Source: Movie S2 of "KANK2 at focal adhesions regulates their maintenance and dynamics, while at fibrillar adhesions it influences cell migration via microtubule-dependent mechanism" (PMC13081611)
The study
The authors grow the human melanoma line RPMI-7951 on uncoated surfaces, lower the amounts of single adhesion proteins (talin1, talin2, KANK2 or integrin subunits) with siRNA, and test what this does to adhesions, the cytoskeleton and cell migration. Talins are adaptor proteins that bind integrins at adhesions.

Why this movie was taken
It belongs to a set of live recordings comparing control siRNA with siRNA against talin2, integrin α5 or KANK2. By the file order and the supplement list, this is the talin2 siRNA condition. The cells stably express EB3-Dendra2 (green), which binds the growing tips of microtubules. Single confocal channel, 63× oil objective with 3.5× zoom, imaged 48 h after transfection. One frame every 33 s for about 5 min per cell; the file has 10 frames and no printed clock. The length of the white scale bar is not stated.

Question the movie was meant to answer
How fast do microtubule plus ends grow in a cell treated with talin2 siRNA, for comparison with control cells?

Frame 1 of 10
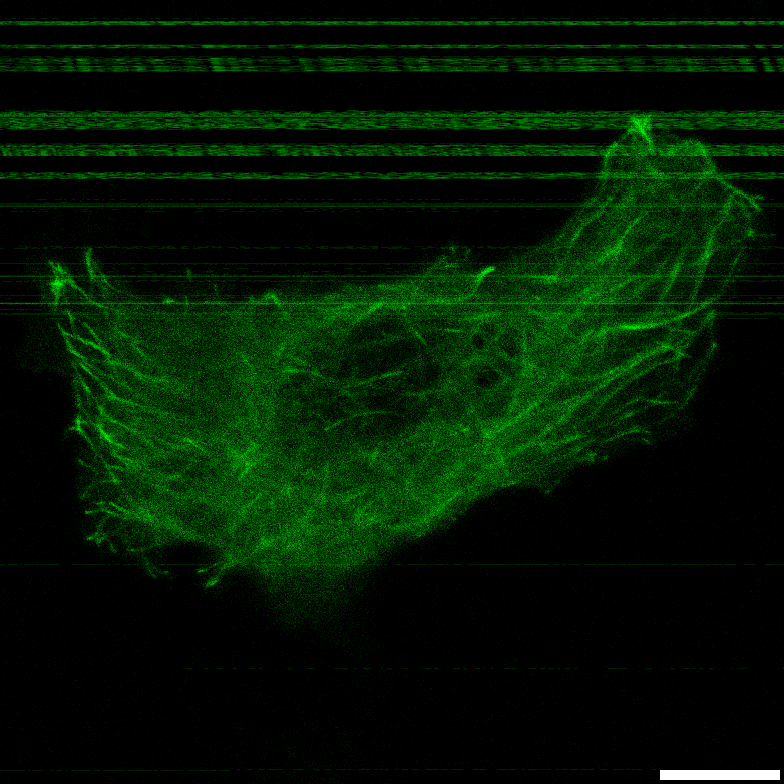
This spread melanoma cell carries a microtubule network whose plus ends normally grow outward, pause and shrink as they explore the periphery. EB3 binds the fresh cap behind each growing tip and unbinds as tubulin there hydrolyses its GTP, so at low levels it marks short comets. At the edge, talins link integrins to actin, and in other cells talin-bound KANK proteins help cortical complexes capture and stabilise microtubules beside adhesions. The experiment asks whether lowering talin2 alters plus-end growth; one cell without its control cannot answer that.

Here EB3-Dendra2 marks long, curved fibres more than isolated comets, over a diffuse soluble pool. EB3 is therefore probably also coating microtubule lattices, as happens when it is abundant, and the thicker fibres may be several microtubules running together. They run lengthwise into the broad arm and fan into the opposite edge, where many finish close to the margin, so microtubules still reach the periphery 48 h after siRNA. The dimmer oval in the middle, crossed by a few fibres, is probably the nucleus. Growth cannot be read from a still, and at speeds typical of other cells a tip would advance several micrometres in 33 s, making individual ends hard to follow between frames.

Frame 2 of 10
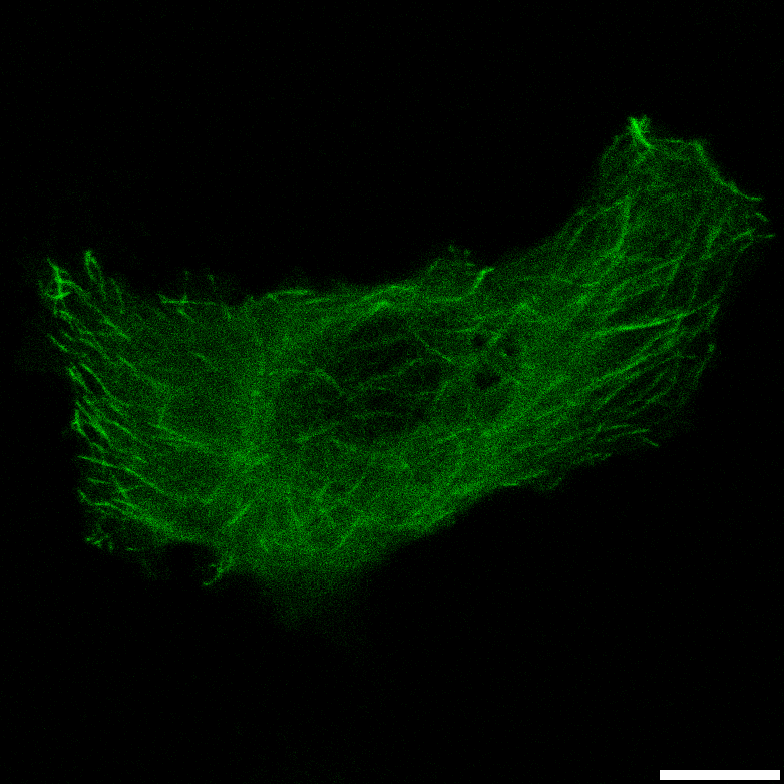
The microtubule network remodels within 33 s while the cell's outline barely moves, so microtubules are turning over or shifting inside a stable footprint. In the broad arm, several EB3-decorated fibres change course or are replaced, and a kinked fibre now stands out in its middle. Growth, shrinkage and sideways bending by motors or actin flow could each produce this, and the interval is too long to tell which fibre became which.

Other structures persist: the thick fibre crossing the arm, the bright cluster at its tip, the fibre lining the margin beside that tip and the short hooked fibre on the upper concave margin. These may be bundled or longer-lived microtubules, perhaps held at the cortex, though no adhesion marker tests that. At the opposite edge, EB3-marked ends still crowd the margin in a changed pattern, so microtubules still reach the periphery after talin2 siRNA. Frame 1 was disturbed by scan noise, so fibres that merely look sharper now may not be new.

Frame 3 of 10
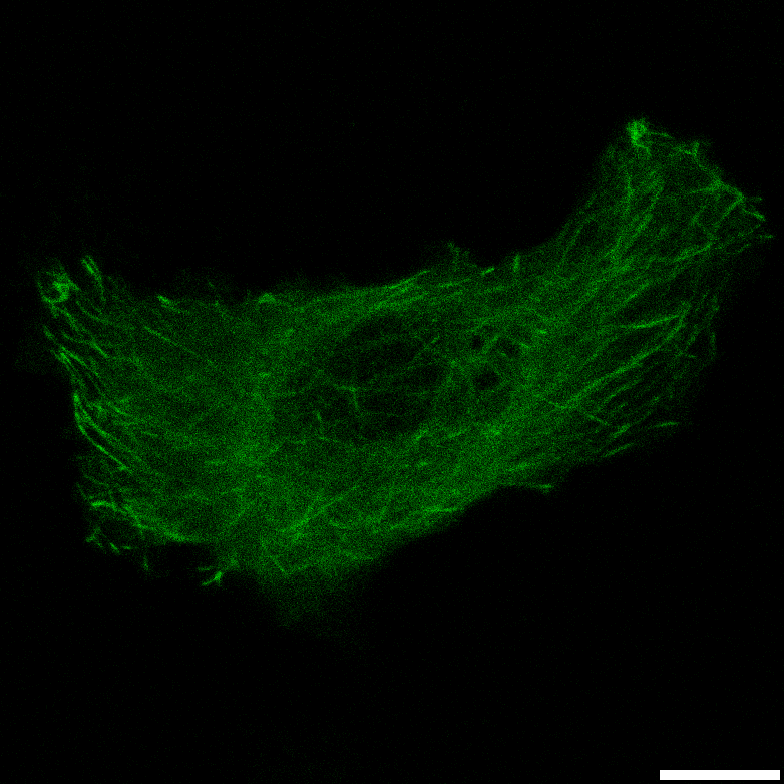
Microtubules at the broad edge opposite the arm keep reorganising while the margin holds its place, so the ends there are not locked into a fixed array. Midway along that edge, where several separate EB3-marked fibres met the margin obliquely, a few long ones now curve and run partly beside it. Microtubules can bend this way when they keep growing against the cortex or when actin flow sweeps them sideways. In other cells, losing cortical capture also lets ends grow on along the edge, but only control cells could tie this pattern to talin2.

Other sites differ in stability. The thick fibre in the lower corner of this edge and the one crossing the arm remain, whereas the arm's kinked fibre has given way to straighter ones and the cluster at its tip is more compact. The hooked fibre I called persistent is now gone, leaving short segments nearby, so it was probably dynamic. The fibres over the presumed nucleus have also changed, so remodelling extends beyond the periphery.

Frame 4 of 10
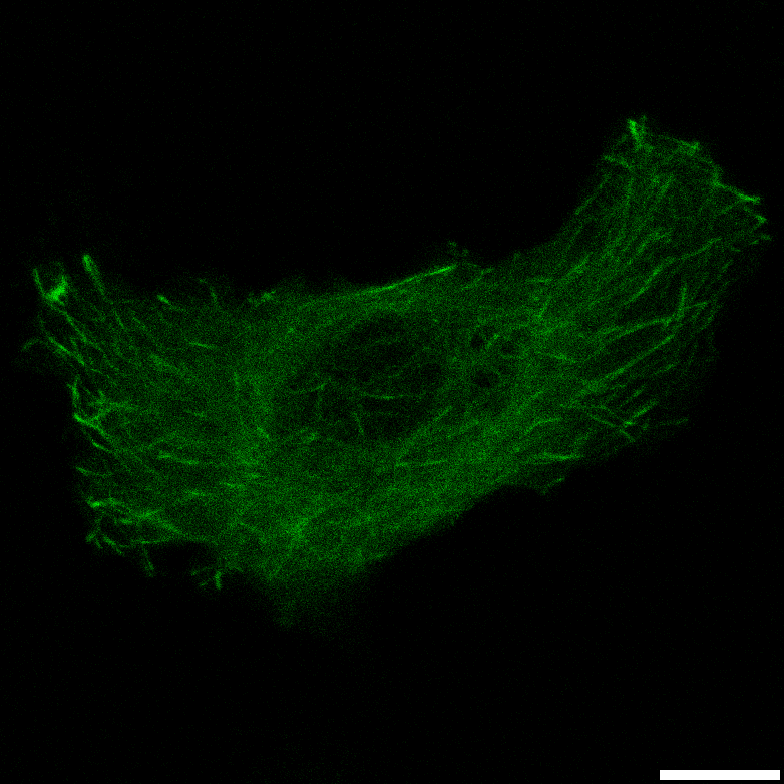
The microtubules along the broad edge rearrange again, so their run beside the margin did not outlast one interval. Midway along that edge, shorter, kinked EB3-marked segments replace most of the long curved fibres. They may have shrunk back and been replaced by new ends, or buckled under growth or actin flow. Just below the edge's upper corner, a new EB3-marked end now projects beyond the other ends into a thin, dim part of the cell that was already there.

In the arm, the thick crossing fibre persists, and its outer part now continues straighter and slightly farther, with a short upright fibre crossing it. Near the arm's lower margin, a fibre pointing toward the edge reaches farther and crosses others, as plus-end growth would produce, though sliding or a neighbouring microtubule could look the same. A long fibre now stands out along the upper concave margin, where nearby short segments have vanished. New segments also cross the presumed nucleus, while the cell outline holds. Growth, loss and bending thus remain mixed at this sampling.

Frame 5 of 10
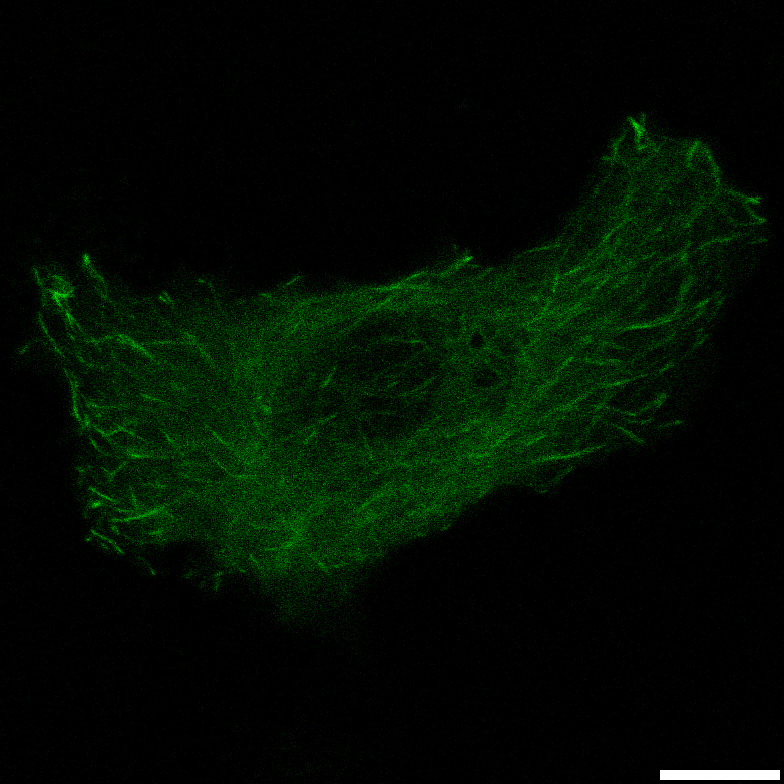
Microtubules along the broad edge change course again. EB3-marked fibres now run down its upper half beside the margin, where kinked segments met it a frame ago. The arrangement therefore recurs, as expected if ends keep growing along the cortex, though sideways sweeping by actin flow could produce it too. In the lower corner, a fibre at a different angle replaces the thick one, so that site also turns over, while one short bright segment at its margin stays.

The long fibre on the upper concave margin now ends slightly farther toward the arm, as slow plus-end growth or sliding would produce; a faster tip could have left and been replaced unseen. In the arm, the thick crossing fibre persists, while the kinked fibre beside it now runs straighter toward the outer margin, perhaps as bending stress relaxed. The crossing fibre near the lower margin reaches a little farther again, which fits slow growth. The arm-tip cluster, the looped cluster at the broad edge's upper corner and several ends in pointed projections of the margin all persist, so these sites probably hold microtubules longer than straight stretches of edge do. The cell outline still holds, so this turnover accompanies no net edge movement.

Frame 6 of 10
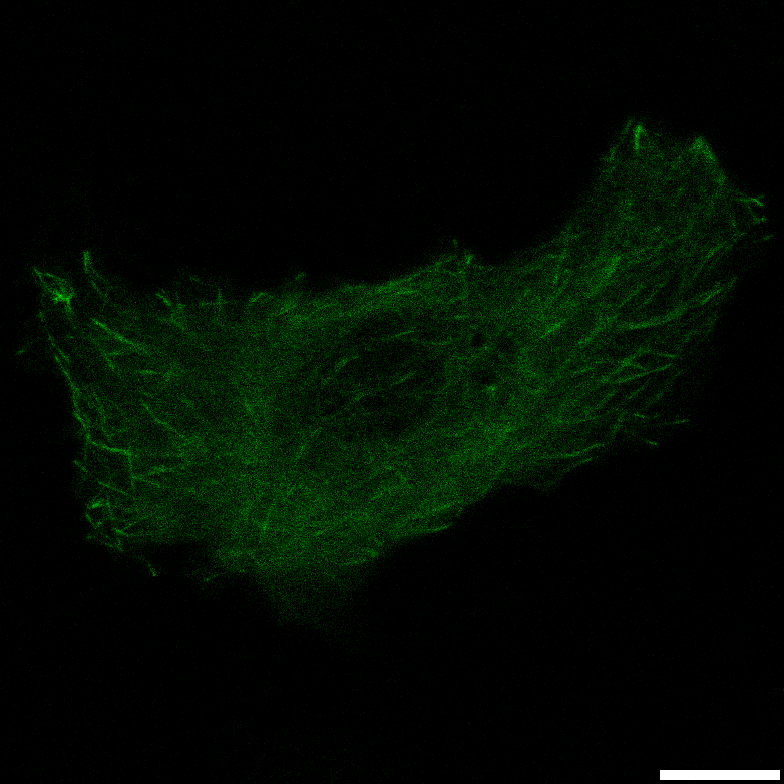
Microtubules along the upper half of the broad edge keep their path beside the margin for a second frame, although details shift. This favours a run along the cortex that outlasts one interval. Its lower end now meets a fibre that heads inward and then turns almost at a right angle. Microtubules are stiff, so if this is one polymer, something is forcing the bend, such as growth against an obstacle or actin flow. Two crossing microtubules would look the same.

In the lower corner, short crossing segments replace the thicker fibres, so most ends there still turn over within 33 s, though the short bright segment at the margin remains. The long fibre on the upper concave margin dims and breaks into pieces, with an end still bright near its former tip, through partial shrinkage, EB3 loss or a move out of focus. In the arm, the thick crossing fibre extends farther toward the outer margin, and the end of the fibre crossing the lower margin advances for a third interval and is now a short comet. Repeated steps in the same direction favour plus-end growth over random replacement. The arm-tip cluster thins to a short rod, while the looped cluster at the broad edge's upper corner persists.

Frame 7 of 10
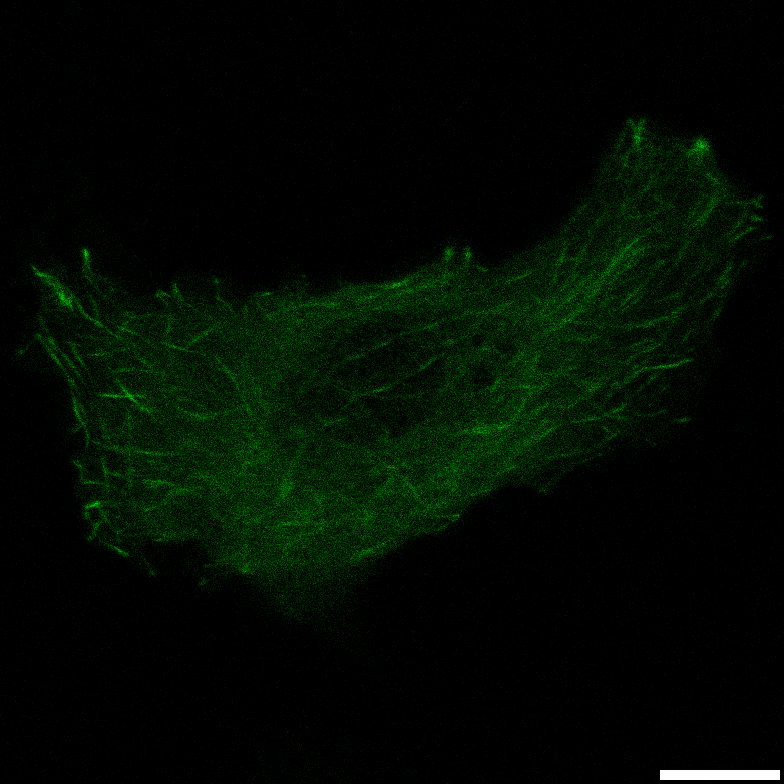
Microtubules keep their run beside the upper half of the broad edge for a third frame, but it now resolves into several roughly parallel EB3-marked strands. The route therefore lasts longer than its detailed arrangement, as if successive ends follow the same cortex or actin flow gathers them there. The sharply angled fibre at its lower end is gone, and a straighter one leads inward from about the same place. A faint upright fibre now passes on both sides of it where the corner was, which favours two crossing microtubules over one sharply bent polymer.

At the upper corner, the looped cluster has become a compact streak continuing into a long inward fibre, so this persistent site also remodels. In the lower corner, one short bright segment stays while its neighbours rearrange. In the arm, the crossing fibre is dimmer and broken in its outer stretch, while a lower one reaches farther out by almost a fifth of the scale bar, consistent with growth or sliding. The rod at the arm's tip now forks, and two short bright ends stand out on projections of the upper concave margin. Longer fibres also cross the presumed nucleus, while the cell outline still holds.

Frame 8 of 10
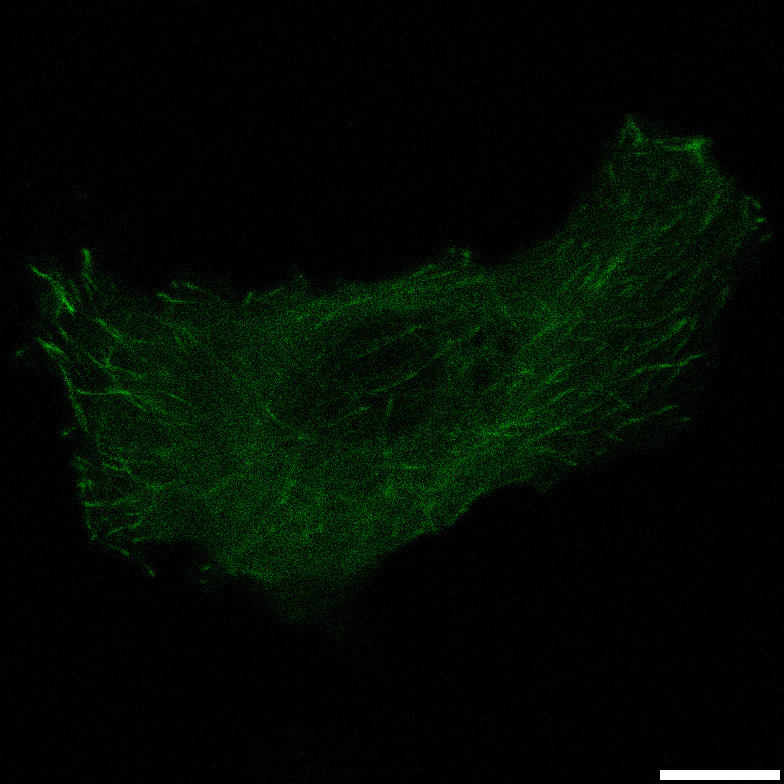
Microtubules still explore the broad edge, and one now appears to bridge the gap to the strands beside the margin. The fibre whose outer end lay just inside the upper half of this edge in the last frame now meets the margin strand, as a plus end growing outward would. Sliding, or a second microtubule filling the gap, could look the same, so this is not a reliable growth speed. The route beside the margin survives a fourth frame with fewer strands, which again suggests that it outlasts its individual microtubules.

At the upper corner, the streak stays but splays, and its inward fibre is now interrupted. In the lower corner, the bright segment dims and continues as a longer, thinner fibre from the same point on the margin, so that end is held while the rest of the corner rearranges.

In the arm, the thick bundle breaks into shorter pieces. The fibre near the lower outer margin extends along its own line for a second interval, by about a tenth of the scale bar, and this repeated outward step favours growth. At the tip, a fibre now runs along the edge, perhaps deflected by the cortex. Growth and loss thus continue in both regions without net edge movement.

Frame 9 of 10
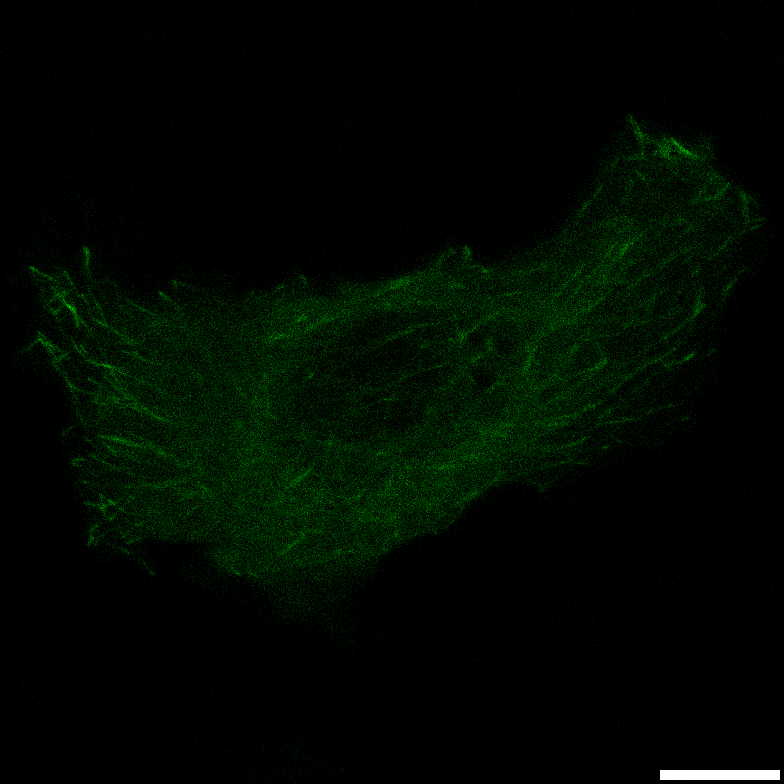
The microtubules give up the lower part of their route beside the broad edge, so the cortex did not hold all of it for long. A margin strand still runs down from near the upper corner, but it now turns inward about where the bridging fibre met it last frame. Roughly parallel EB3-marked fibres approach the freed stretch obliquely, several ending short of it. Probably some microtubules shrank while others grew in or straightened, though a shift out of focus could also hide the margin strands. The route along the upper half, seen since frame 5, was therefore long-lived relative to single fibres.

The upper-corner streak persists, as do the ends projecting beyond it, while the lower-corner segments become a crossing cluster. One EB3-marked end at the arm's lower margin has now kept its place for several frames, so some ends are paused, captured or bundled while others turn over. At the arm's tip, the fibre along the edge shortens to a tilted streak, so any deflection there was brief. Nearer the outer margin, longer curved fibres replace broken pieces. The long fibre over the presumed nucleus fades to fainter pieces. The outline still holds.

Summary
Microtubules grow by adding tubulin at their plus ends and shrink when their protective caps are lost. In this melanoma cell the network kept remodelling within a nearly fixed outline. At 0 s, EB3 marked long fibres fanning toward the broad edge and running into the arm, so microtubules reached the periphery 48 h after siRNA. By 66 s, some curved beside the broad edge. That run broke up at about 99 s, then re-formed along the edge's upper half from about 132 to 231 s, while its strands changed. By 264 s its lower part was gone and fibres approached obliquely, several ending short of the margin, while an upper part remained. In the arm, fibres bent, broke up, vanished or reached farther out between frames. EB3-marked ends lasted longest in corners and pointed projections: the broad edge's upper corner, the arm's tip and prongs, and single sites at the lower corner and the arm's lower margin. Growth, shrinkage, sliding and bending could all contribute. Signal fell to about 45% by 264 s, probably by bleaching, so some late losses may be only apparent. The tenth frame is blank.

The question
The movie supports continued plus-end growth after talin2 siRNA but gives no population speed. Two ends in the arm could be followed. One near the lower margin advanced by about a tenth of the scale bar per 33 s from frames 3 to 6, and another by a tenth to a fifth from frames 6 to 8. Repeated steps along one line favour growth, though sliding is not excluded. Faster ends would escape this sampling, so these two may be unusually slow.

In the study's control movie, ends are easier to follow, and one moved only about a twentieth of the bar per frame. After allowing for image noise, frame-to-frame similarity of the fibre pattern was 0.80 to 0.86 in that control cell and 0.43 to 0.59 here. This agrees with faster growth after talin2 knockdown in another melanoma line (PMC10353188). However, it compares one cell with one cell, and turnover, bending and EB3 level affect similarity too, so it is a hint and not a measured speed difference. No talin2 measurement is shown, and imaging every 1 to 2 s would be needed.

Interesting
EB3 marks long fibres throughout (clearest in frames 1 and 3). The control cell shows fibres and short comets, while the KANK2 and integrin α5 siRNA cells show mostly comets, so lattice labelling may follow EB3 level in each cell, or fibres may be bundled. I am fairly sure of the pattern but not its cause. Sorting cells by EB3 level, and staining tubulin beside endogenous EB1, would test this.

Microtubules ran beside the broad edge for about 100 s (frames 5 to 8), longer than individual strands seemed to last. In HeLa cells, losing the cortical complexes that KANK1 links to talin turns growth from perpendicular to parallel to the edge (PMC4995097). The control cell here also has fibres along part of its margin, and they last longer, so the run alone is not a sign of talin2 loss. I am moderately sure of the route. Fast imaging with actin and adhesion markers, in control and talin2-depleted cells, would test the cause.

Ends in corners and projections stayed while neighbouring stretches changed. In myoblasts, captured ends stay near the cortex for about 320 s by alternating very short phases of growth and shrinkage (PMC1971230). That could explain still but EB3-marked ends here, as could narrow spaces that funnel successive microtubules. Persistence is fairly clear, while capture is a guess. Imaging paxillin and KANK with EB3, then photoactivating tubulin there, would test whether the same polymers stay.

